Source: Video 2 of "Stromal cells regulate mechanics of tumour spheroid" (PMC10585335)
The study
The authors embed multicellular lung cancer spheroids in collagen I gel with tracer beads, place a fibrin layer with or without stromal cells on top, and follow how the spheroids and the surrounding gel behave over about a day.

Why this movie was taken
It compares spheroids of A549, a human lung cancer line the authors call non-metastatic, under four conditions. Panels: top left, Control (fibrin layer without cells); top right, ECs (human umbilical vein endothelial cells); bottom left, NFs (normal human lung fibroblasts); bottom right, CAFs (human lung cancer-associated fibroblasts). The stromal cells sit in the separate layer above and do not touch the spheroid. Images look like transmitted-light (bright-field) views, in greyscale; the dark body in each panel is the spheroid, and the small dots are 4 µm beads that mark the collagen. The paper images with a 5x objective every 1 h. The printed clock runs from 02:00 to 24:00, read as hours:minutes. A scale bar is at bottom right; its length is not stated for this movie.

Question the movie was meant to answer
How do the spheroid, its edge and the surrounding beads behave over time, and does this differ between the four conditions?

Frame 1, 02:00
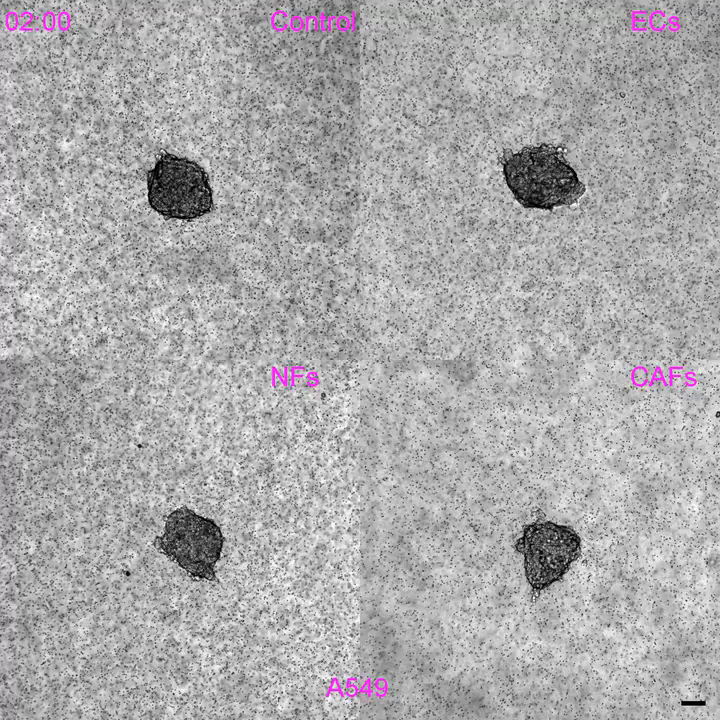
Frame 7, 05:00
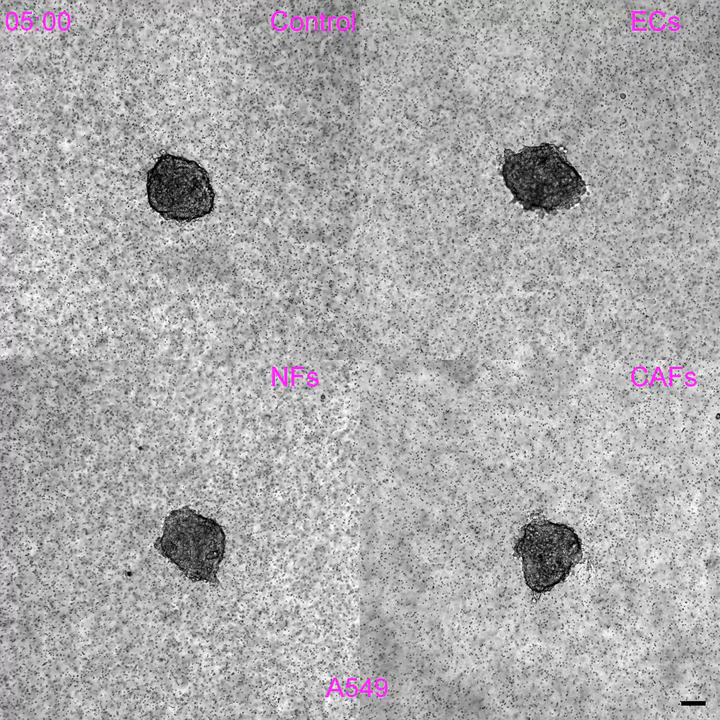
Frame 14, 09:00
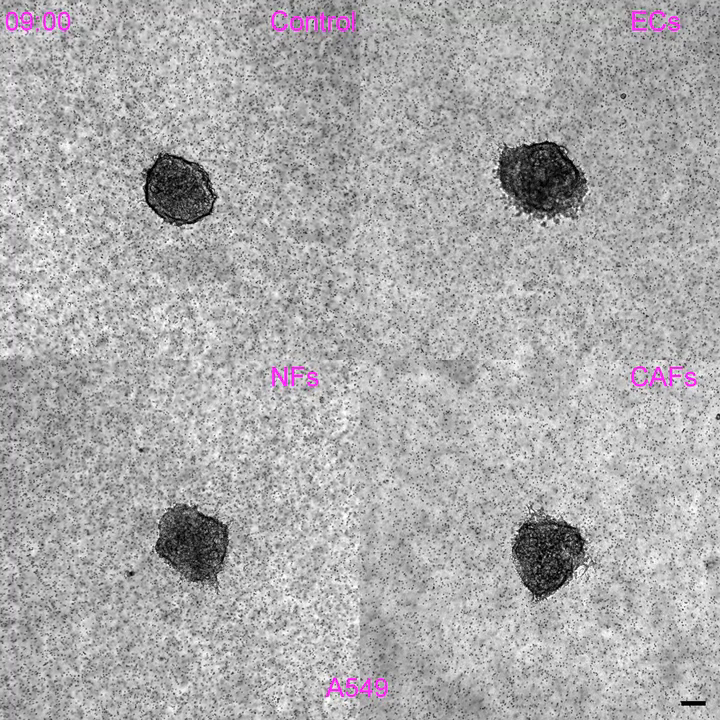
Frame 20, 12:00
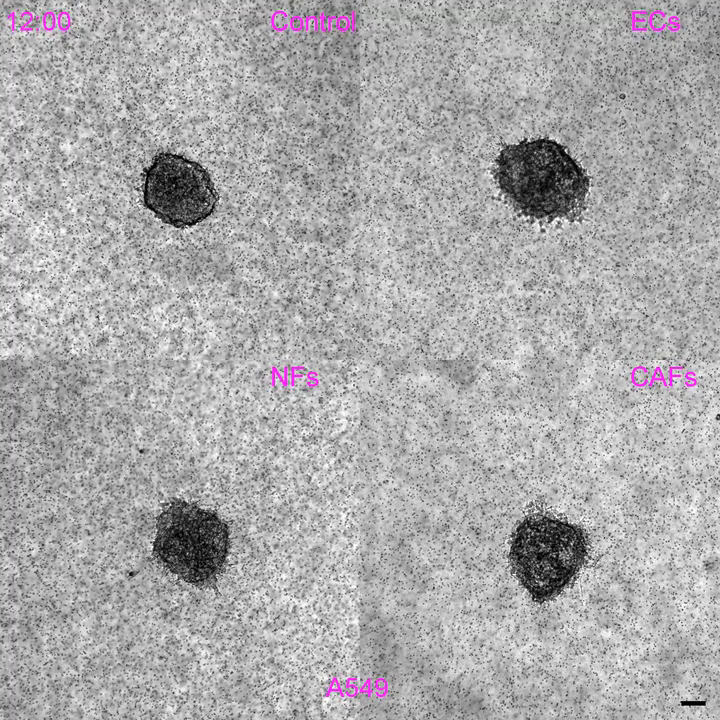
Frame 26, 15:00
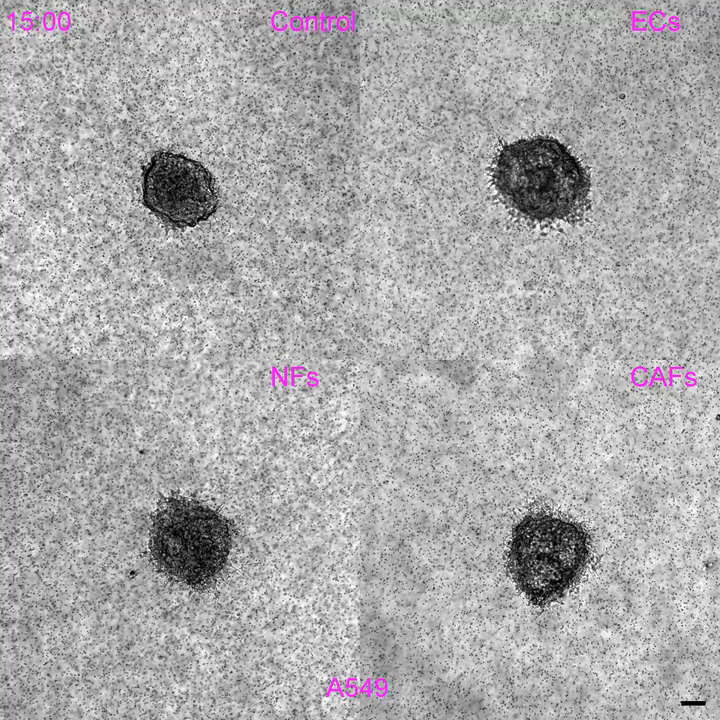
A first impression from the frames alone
Pulling on the gel and spreading into it rank in different orders. Seen: the control draws beads in most (about 21% of its starting radius over the day, from my notes) yet has the smallest outline gain and shortest fringe. The CAF spheroid draws them in least (about 5%) yet enlarges about 2.5-fold and carries a dense halo. Inference: net far-field traction does not predict early invasion here. Edge cells might thread between fibres with locally balanced forces, or stromal cells might stiffen or pre-tension the gel from above, so equal force would move beads less. One spheroid per condition leaves the cause open.

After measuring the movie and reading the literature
Cancer clusters that pull less often spread more
In this movie the cancer-cell cluster without supporting cells drags the gel inward most and spreads least, and the one beneath cancer-associated fibroblasts pulls least and spreads more, but one of the four clusters breaks the pattern, and the paper's abstract already reports the overall opposite trend.

What could not be tested comes first: this movie holds one spheroid per condition, no spheroid-free gel, and no force or stiffness measurement. Cause is therefore inference.

A cancer spheroid in collagen drags the gel inward and spreads into it. The first reader said these two rank differently, with the unaccompanied spheroid pulling most and spreading least, and the one under cancer-associated fibroblasts (CAFs) pulling least yet spreading well.

The pixels confirm that contrast. Over 23 distinct hourly images, gel at 2.5-3.5 starting radii moves inward by 20% of the starting radius in Control, 16% with normal fibroblasts (NFs), 6% with endothelial cells (ECs) and 5% with CAFs. Optical flow agrees, reading about 8% high on a synthetic test. Motion is radial and weakens outward, so drift or whole-gel shrinkage does not explain it. Outlines grow 1.8-fold in Control, 2.2 with ECs, 2.5 with CAFs and 2.9 with NFs, in that order at all nine threshold settings. A texture ratio nearly ties Control with ECs.

All three stromal spheroids pull less and spread more than Control, but one of four breaks a strict inverse ranking: NFs pull second hardest and spread most, and until 14 h they pulled slightly more than Control. In the SK-MES-1 movie two of three stromal spheroids pull less; the EC spheroid pulls like Control and all three spread more.

The paper already reports this as a headline result: a negative correlation in its abstract, group means in the text, maps in Fig. 2 and plots in Fig. 3 with 8-14 wells per A549 condition. The A549 group means rank perfectly inversely, so the NF spheroid shown is probably atypical. Fig. 4 adds fibre alignment and cytokines.

The authors propose that stromal cytokines shift cells from collective to single-cell invasion, near the first reader's threading idea. Support is incomplete: IL-6 raised invasion without significantly lowering pull, and ECs and CAFs already pull weakly by 6 h. Stromal stiffening remains untested, since stiffness was measured only in acellular gels.

Bead displacement is also net: a growing spheroid pushes gel outward. An upper-bound correction lifts NFs above Control but leaves ECs and CAFs well below. Late outward motion in three SK-MES-1 stromal spheroids fits push or relaxing pull equally.

The nearest other paper opened finds pull and escape rising together in its most invasive line, but similar pull with different spreading in two others. Conclusion: real, measured, and already in the source paper.

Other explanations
1. Outward push from growth hides part of the pull. For: SK-MES-1 beads reverse late with ECs, NFs and CAFs (-4.8, -3.9, -1.7% after 14 h), and the A549 NF pull slows as it spreads. Relaxing pull fits as well. An upper-bound push (outline as a solid sphere, linear gel) gives corrected pulls of 25.5 (Control), 14.0 (ECs), 30.9 (NFs), 15.5% (CAFs). Against as sole cause: ECs and CAFs stay well below Control, and differ from it before most growth. Contributes 50%; sole cause 7%.

2. Stromal cells stiffen or pre-tension the gel (first reader). Not tested: AFM was on acellular gels only. Against: fibrin was chosen to limit shrinkage, and NFs, expected to tension a gel, leave pull largely intact. 15% as main cause.

3. Matrix digestion weakens force transmission. Authors report preliminary MMP activity. Not testable here. 20% as contributor.

4. Spheroid-to-spheroid chance. Single spheroids vary widely in Fig. 3g,h. 5% for Control versus CAFs, which is significant for both measures in group data; 60% for the NF outlier.

5. Tracking, drift or focus artefact. Two methods agree; motion is radial in every sector and decays outward. 3%.

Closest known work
PMC10585335 (opened; the source): same experiment and finding, with replicates. Nothing is left as new except that the NF spheroid shown spreads more than the NF mean.

PMC11078555 (opened, passages): breast cancer spheroids on collagen. The most invasive line pulls and escapes most, but the non-tumorous and moderately invasive lines pull alike and spread differently, and local displacement and spreading are not strongly correlated. Same: pull alone does not predict escape. Differs: no stromal cells, spheroids on top of the gel, opposite overall sign.

PMC7192581 (opened, passages): same kind of collagen assay, inward fields, and discussion of growth causing outward deformation. No stromal comparison in the passages read.

PMC4896628 (search result only): title says spheroid tension facilitates invasion, a contrasting view.

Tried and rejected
Drift of up to about 3 px: removed, result unchanged. Near-duplicate frames: removed. Threshold choice: A549 order unchanged in 9 of 9 settings, SK-MES-1 order among stromal conditions not stable. Bins inside 2 R0: not used, fringe contaminated. Outward push as sole cause: fails for 2 of 3 stromal spheroids. A rank correlation over four spheroids: too weak to use. Free-centre fits: the centre moved 4-12 px in A549 and failed outright for SK-MES-1 NFs and CAFs, so decay exponents are not relied on. Not runnable: replicates, spheroid-free gel, gel stiffness under stromal cells, force, myosin inhibition.

